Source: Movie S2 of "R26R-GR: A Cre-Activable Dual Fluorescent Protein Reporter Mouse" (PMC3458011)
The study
The authors made a mouse line with a dual fluorescent reporter in the R26 locus, switched on when Cre removes a stop cassette, and tested it in embryos, adult tissues and cultured cells.

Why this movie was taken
It tests the already activated reporter (R26-GR) in living primary mouse embryonic fibroblasts. The caption, text and figure legend say the cells came from an E14.5 embryo, heterozygous according to the text and legend; the methods instead say homozygous E13.5 embryos. Green is H2B-EGFP, a histone fusion marking chromatin. Red is mCherry-GPI, a lipid-anchored protein designed to mark the plasma membrane. Both are made from one transcript and separated by a 2A peptide. It is a single merged two-colour panel. Cells were kept at 37°C with 5% CO2 and imaged with a 20X objective, every 2 min with three z sections 5 µm apart. No clock or scale bar is visible in the first and last frames, and it is not stated whether each movie frame is one time point.

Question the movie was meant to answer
Is the signal in both channels sufficient to follow cells over time, and what do the cells and their nuclei do?

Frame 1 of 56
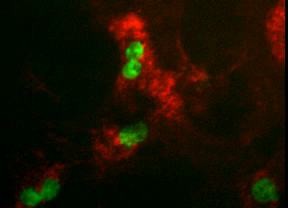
These primary fibroblasts already carry the Cre-activated reporter, so one transcript supplies both markers. Ribosome skipping at the 2A sequence releases H2B-EGFP, which enters nucleosomes and reports chromatin, separately from mCherry-GPI, which enters the ER, gains its lipid anchor and travels through the Golgi toward the outer face of the plasma membrane. Cultured fibroblasts normally spread, crawl and divide; the movie tests whether the two signals are strong enough to follow that.

The nuclei in view look like interphase nuclei: H2B-EGFP fills rounded bodies, with no condensed chromosomes or metaphase plate. Brighter patches in the upper pair are probably compact heterochromatin, which forms prominent chromocentres in mouse cells. That pair touches, as does another at the lower left, and the central nucleus is either lobed or two overlapping nuclei. They could be recent daughters, binucleate cells or neighbours pressed together; one frame cannot decide.

mCherry-GPI is mostly grainy and concentrated beside the nuclei, with only faint thin extensions into the periphery. This suggests a large pool in secretory or endocytic compartments, although membrane over the thick cell centre would also look bright. Cell borders are therefore harder to trace than nuclei, and signal strength differs between cells, perhaps through expression or focal depth.

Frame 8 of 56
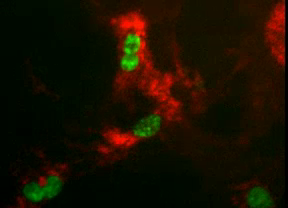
The central fibroblast is probably starting to prepare for mitosis. Its H2B-EGFP breaks into spots of rising contrast, while the single nucleus at the lower right grows smoother instead, so a general gain in sharpness is unlikely. Early prophase condensation inside a still intact nuclear envelope would look like this; the outline stays oval and no separate chromosomes can be made out, so a change in this nucleus's own focal depth is not excluded.

The nucleus also shifts steadily toward the neighbouring cell's mCherry-rich arm, and the mCherry-GPI pool follows and gathers into a compact band behind it, mostly late in the interval. Actomyosin contraction of the rear, pulling on the nucleus through cytoskeletal links, could do this in a crawling cell or in one beginning to retract for division; the leading edge is too faint to show that the whole cell is advancing. The nucleus now reads as one smooth oval, making two overlapping nuclei unlikely.

The upper two nuclei move together toward the mCherry mass at the cell's upper end, which hardly shifts. Such coupled movement favours a shared cytoplasm, though two attached cells remain possible. The lower-left pair also stays together.

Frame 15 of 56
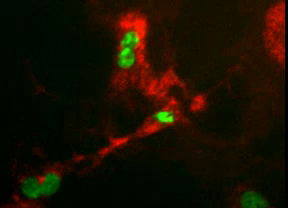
The central fibroblast is entering mitosis. Its nucleus keeps a speckled oval outline at first, then quickly shrinks and brightens into thick H2B-EGFP bars. These become a jagged, forked mass and then a tighter clump, as the same histone is packed into less space. This fits prophase into prometaphase: condensin compacts the chromosomes, the nuclear envelope probably breaks down as the smooth outline disappears, and spindle microtubules begin gathering them. No flat metaphase plate has formed. Apoptotic condensation is possible, but the arm-like projections favour chromosomes.

Meanwhile, the mCherry-GPI band behind the nucleus draws out into a tapering strand as signal gathers beside the chromosomes, consistent with mitotic retraction that leaves a thin attached tail. A separate patch beyond the chromosomes compacts into a small round body, but its owner is unclear.

The other nuclei remain in interphase, and both pairs stay together.

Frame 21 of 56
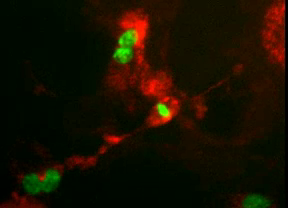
The central fibroblast is aligning its chromosomes while its body rounds up, so it has probably reached metaphase or is very near it. The forked H2B-EGFP mass draws in its arms, passes through a blocky clump and ends as a smooth short bar. This is what spindle microtubules and chromosome motors would produce by bringing chromosomes to the cell's middle. The single, smoothly aligned mass weakens the apoptosis alternative.

mCherry-GPI now surrounds the chromosomes in a teardrop-shaped body, consistent with cortical actomyosin tension rounding the cell, while a thin beaded strand still runs toward the lower-left pair. A second fine strand sharpens on the opposite side, running on beyond the small separate body in almost the same line, so the mother may be held from both ends. The bar lies roughly across this line, so the spindle probably points along it; in HeLa cells the spindle turns toward cortex rich in retraction fibres (PMC4910015).

The neighbour's arm also withdraws its pointed extension into a rounded lump, mostly late in the interval. The small separate body loosens into a branched patch, so its earlier rounding was temporary. The other nuclei stay in interphase.

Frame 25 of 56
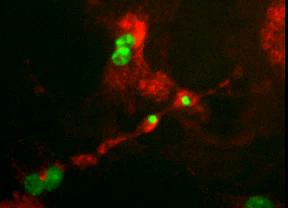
The central fibroblast completes chromosome segregation and pinches itself nearly in two. Its single H2B-EGFP bar splits abruptly into two compact masses, which confirms the metaphase reading and all but excludes apoptosis. The sisters move apart along the line of the two strands, as predicted from the plate's orientation. The separation starts with a jump, then continues more slowly, as expected when cohesin cleavage frees the chromatids and spindle shortening and elongation pull them apart.

Cytokinesis follows: the mCherry-GPI body elongates, narrows between the masses and is left as a thin bridge, consistent with an actomyosin ring closing at the spindle midzone. Abscission cannot be judged. One mass looks rounder and smaller at first, but a tilted plate could explain that, so unequal segregation is not shown.

The daughters already stretch outward, one into the old tail and the other onto the far strand, where mCherry-GPI brightens. This second daughter also meets the branched patch; they now look continuous, but contact or overlap with another cell's process would look the same. Both daughters are probably respreading along retained attachments, as daughters of other cultured cells do along retraction fibres (PMC7614879). Chromatin is still compact, and the other nuclei stay in interphase.

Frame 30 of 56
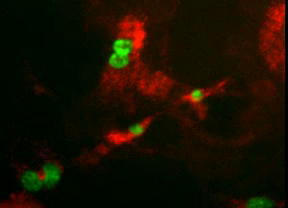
The two daughters are leaving mitosis and pulling apart as separate, respreading cells. The distance between their chromatin masses nearly doubles after the furrow has narrowed, so crawling and cortical traction along the old attachments are now probably doing the work rather than the spindle.

The mCherry-GPI bridge stretches, thins and becomes hard to trace by the end. It may have been cut, but an intact bridge below detection is equally possible. One daughter's mCherry-GPI gathers in the old tail ahead of its nucleus while the far beads fade. The other sharpens into arms: the longest thickens along the fine far strand, in line with the division axis, and a shorter one lies over the branched patch. Each daughter thus spreads along one of the mother's two lines of attachment.

H2B-EGFP covers larger, softer ovals in both daughters than at anaphase, which fits telophase decondensation and probably nuclear envelope reassembly. The tail-side mass loses its peak brightness and its sharp edge within a single frame, too suddenly for chromatin to unfold, so it probably moved out of focus; its apparent lead over its sister is not evidence of earlier decondensation.

The upper pair slips slightly back from its mCherry mass, its nuclei still together and now overlapping, and remains in interphase.

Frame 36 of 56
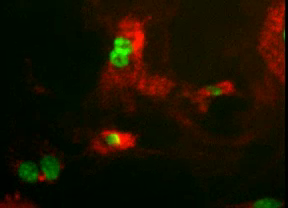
The daughters keep moving apart and respreading, but their nuclei now change position within the cells. In the tail-side daughter, the nucleus travels through an almost stationary mCherry-GPI pool, first overlapping it, then emerging with most of the signal behind. As the pointed side facing the sister shortens and blunts, the body becomes compact, probably through rear contraction while the cytoskeleton recentres the nucleus. Losing that taper fits a severed or slack bridge, but does not prove abscission.

The sister's nucleus slides into its longer arm, whose tip changes from pointed to blunt as mCherry-GPI gathers there. Its H2B-EGFP briefly looks two-lobed before forming an elongated oval.

The two nuclei change brightness in opposite directions: the tail-side total roughly doubles by mid-interval and then falls back, while the sister's drops to less than half, yet the upper pair stays constant. Decondensation only spreads a fixed amount of histone, and such swings within minutes are too fast for synthesis or loss, so the nuclei are probably shifting in depth as the cells change shape. Brightness therefore cannot rank how far each daughter has decondensed.

The lower-left nuclei shift together past a small, nearly fixed mCherry-GPI spot, which is compatible with one binucleate cell.

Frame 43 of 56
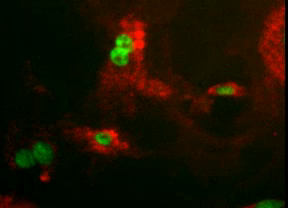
The tail-side daughter is settling into a polarised, interphase-like shape. Its mCherry-GPI pool, earlier mostly behind the nucleus, comes to surround it, while a faint process pointing away from the sister lengthens and brightens. The sister-facing side thins to a small knob, so protrusion in front and rear contraction are probably moving the cell onward. Its H2B-EGFP opens into a ring with a dark centre, possibly a nucleolus re-forming and excluding chromatin.

The sister becomes a compact spindle with its nucleus between two mCherry-GPI poles. It pulls away from the branched patch, which stays in place and fades; this suggests released adhesions, with the patch either left behind by the sister or part of another cell that it had only been touching.

The lower-left nuclei move off together at a steady pace and press closer, leaving their mCherry-GPI spot behind. That still fits one binucleate cell, with the spot perhaps an anchored rear. Beside the upper pair, mCherry-GPI resolves into round globules, either swollen vesicles or membrane blebs.

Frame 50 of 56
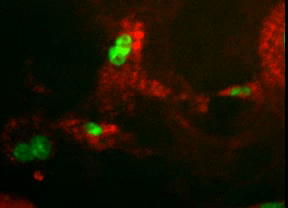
Both daughters are crawling farther apart as they respread. The tail-side daughter carries its nucleus away from its sister, while its mCherry-GPI opens from a tight collar into looser arms. The brightest signal gathers just behind the nucleus, possibly a reassembled Golgi or a thick membrane fold. The dark nuclear centre fills in over the first half of the interval and the H2B-EGFP becomes compact and bright, so my nucleolus reading looks weaker; a ring-shaped or folded young nucleus turning in view fits as well. The total signal also rises by about a third, so a shift in depth probably contributes and recondensation need not be invoked.

The sister advances steadily, its rear drawn to a point and its front broadening toward the large neighbour. Its nucleus becomes two-lobed, perhaps squeezed or folded in the narrow body. The patch behind it persists in line with the upper cell's arm, so that cell may own it.

The lower-left nuclei again move together, more slowly, and the strand to their mCherry-GPI spot fades. The spot first hops toward them, then slips back and sideways, ending slightly farther away. This suggests a yielding rear attachment that lets go, or shed membrane, rather than a fixed anchor.

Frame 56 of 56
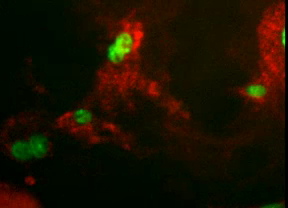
The daughters continue to separate, and the sister appears to break free of a stretched attachment. Within a single frame partway through the interval, the patch behind it recoils toward the upper cell's arm, while the sister's two-lobed nucleus becomes a brighter, smooth oval and its tail shortens; other cells do not jump. Release of a shared, tension-bearing tether would explain both, although a change in the nucleus's depth could contribute to its brightening. Fibroblasts in other studies also retract a narrow trailing edge abruptly (PMC10881163). The recoil favours the upper cell as the patch's owner. The sister then comes to lie against the large neighbour.

The tail-side daughter's nucleus moves steadily forward and becomes rounder and dimmer, and its patchy dark interior returns. This restores the size and brightness it had before its compact, bright phase, so the change is probably a nucleus turning or shifting in depth rather than new G1 expansion. Its chromatin still covers more than twice the area it did just after segregation, so decondensation itself has lasted. Its mCherry-GPI opens into trailing arms, and the brightest patch lags behind, making a nucleus-linked Golgi less likely than a membrane fold.

The lower-left spot now drifts away from its nuclei toward the cell entering nearby, so my rear-attachment reading looks weaker.

Overall, H2B-EGFP followed one division clearly; mCherry-GPI showed rounding, furrowing and respreading, but not every cell border.

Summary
These fibroblasts make both markers from one Cre-activated transcript: H2B-EGFP enters chromatin, while mCherry-GPI passes through the secretory pathway toward the cell surface. If each frame is one 2-min time point, which is not stated, the movie lasts about 110 min. The central fibroblast begins in interphase (frame 1, 0 min), probably starts prophase by frame 8 (14 min) and has clearly condensed chromosomes by frame 15 (28 min). By frame 21 (40 min) it has rounded and aligned them, probably at metaphase. The chromatids separate at frame 22 (42 min), and by frame 25 (48 min) the body has narrowed to a thin bridge, as spindle forces and an actomyosin ring would produce. By frame 30 (58 min) the daughters are respreading and their chromatin is loosening. They then crawl apart, probably by protrusion in front and contraction behind. At frame 53 (104 min) a patch behind one daughter recoils abruptly, as if a tether gave way, and that daughter ends against a large neighbour. The other ends with a rounder nucleus, more than twice the area of its chromatin at frame 25. No other nucleus visibly divides, and both close pairs stay together. Abscission was never resolved.

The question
The movie answers the question partly: clearly for nuclei, less so for whole cells. H2B-EGFP stays bright enough to follow one nucleus through condensation (frames 8–15), alignment (frame 21), segregation (frames 22–25) and early decondensation (by frame 30), and to keep both daughters identifiable. Its brightness is less reliable than its shape: each daughter's total signal swings at least twofold within minutes (frames 29–37) while the upper pair stays steady, probably because the daughters move in depth. mCherry-GPI shows rounding, furrowing, respreading and polarised shapes (frames 15–43), but thin margins stay faint, the bridge is lost near frame 30, and the patch near the sister could not be assigned confidently. The cells crawl, reshape and divide once, and nuclei move within them. One division in one field, with no unlabelled control, cannot establish general performance or whether the reporter is harmless.

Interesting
1. Two pairs of nuclei move together throughout (frames 1–56), and the upper pair overlaps from about frame 25. Each could be one binucleate cell, from failed cytokinesis or fusion, or two attached cells. I am moderately confident of shared cytoplasm. Testing needs a continuous border stain, photobleaching of a cytoplasmic dye, and earlier imaging to find their origin.

2. The mother rounds between two thin strands on opposite sides, divides along their line, and each daughter respreads along one of them (frames 15–30). Retraction fibres are known to guide spindle position and daughter respreading in other cultured cells (PMC7614879). The alignment here is clear, but causation is a guess from one cell, and it is not certain that the far strand was the mother's. Laser-cutting a strand or using adhesive micropatterns, with spindle and actin markers, would test this.

3. mCherry-GPI is grainy and concentrated near nuclei, and one small spot is left behind by the lower-left pair (frames 34–43) and later drifts on its own (frames 47–56). An internal pool is likely, since GPI-anchored proteins also enter endosomes in mammalian cells (PMC2728541); shed membrane is speculative. Surface anti-mCherry staining without permeabilisation, Golgi and lysosome markers, and phospholipase C release of GPI-anchored protein would separate surface from internal signal; higher-resolution imaging could test whether the spot is detached.

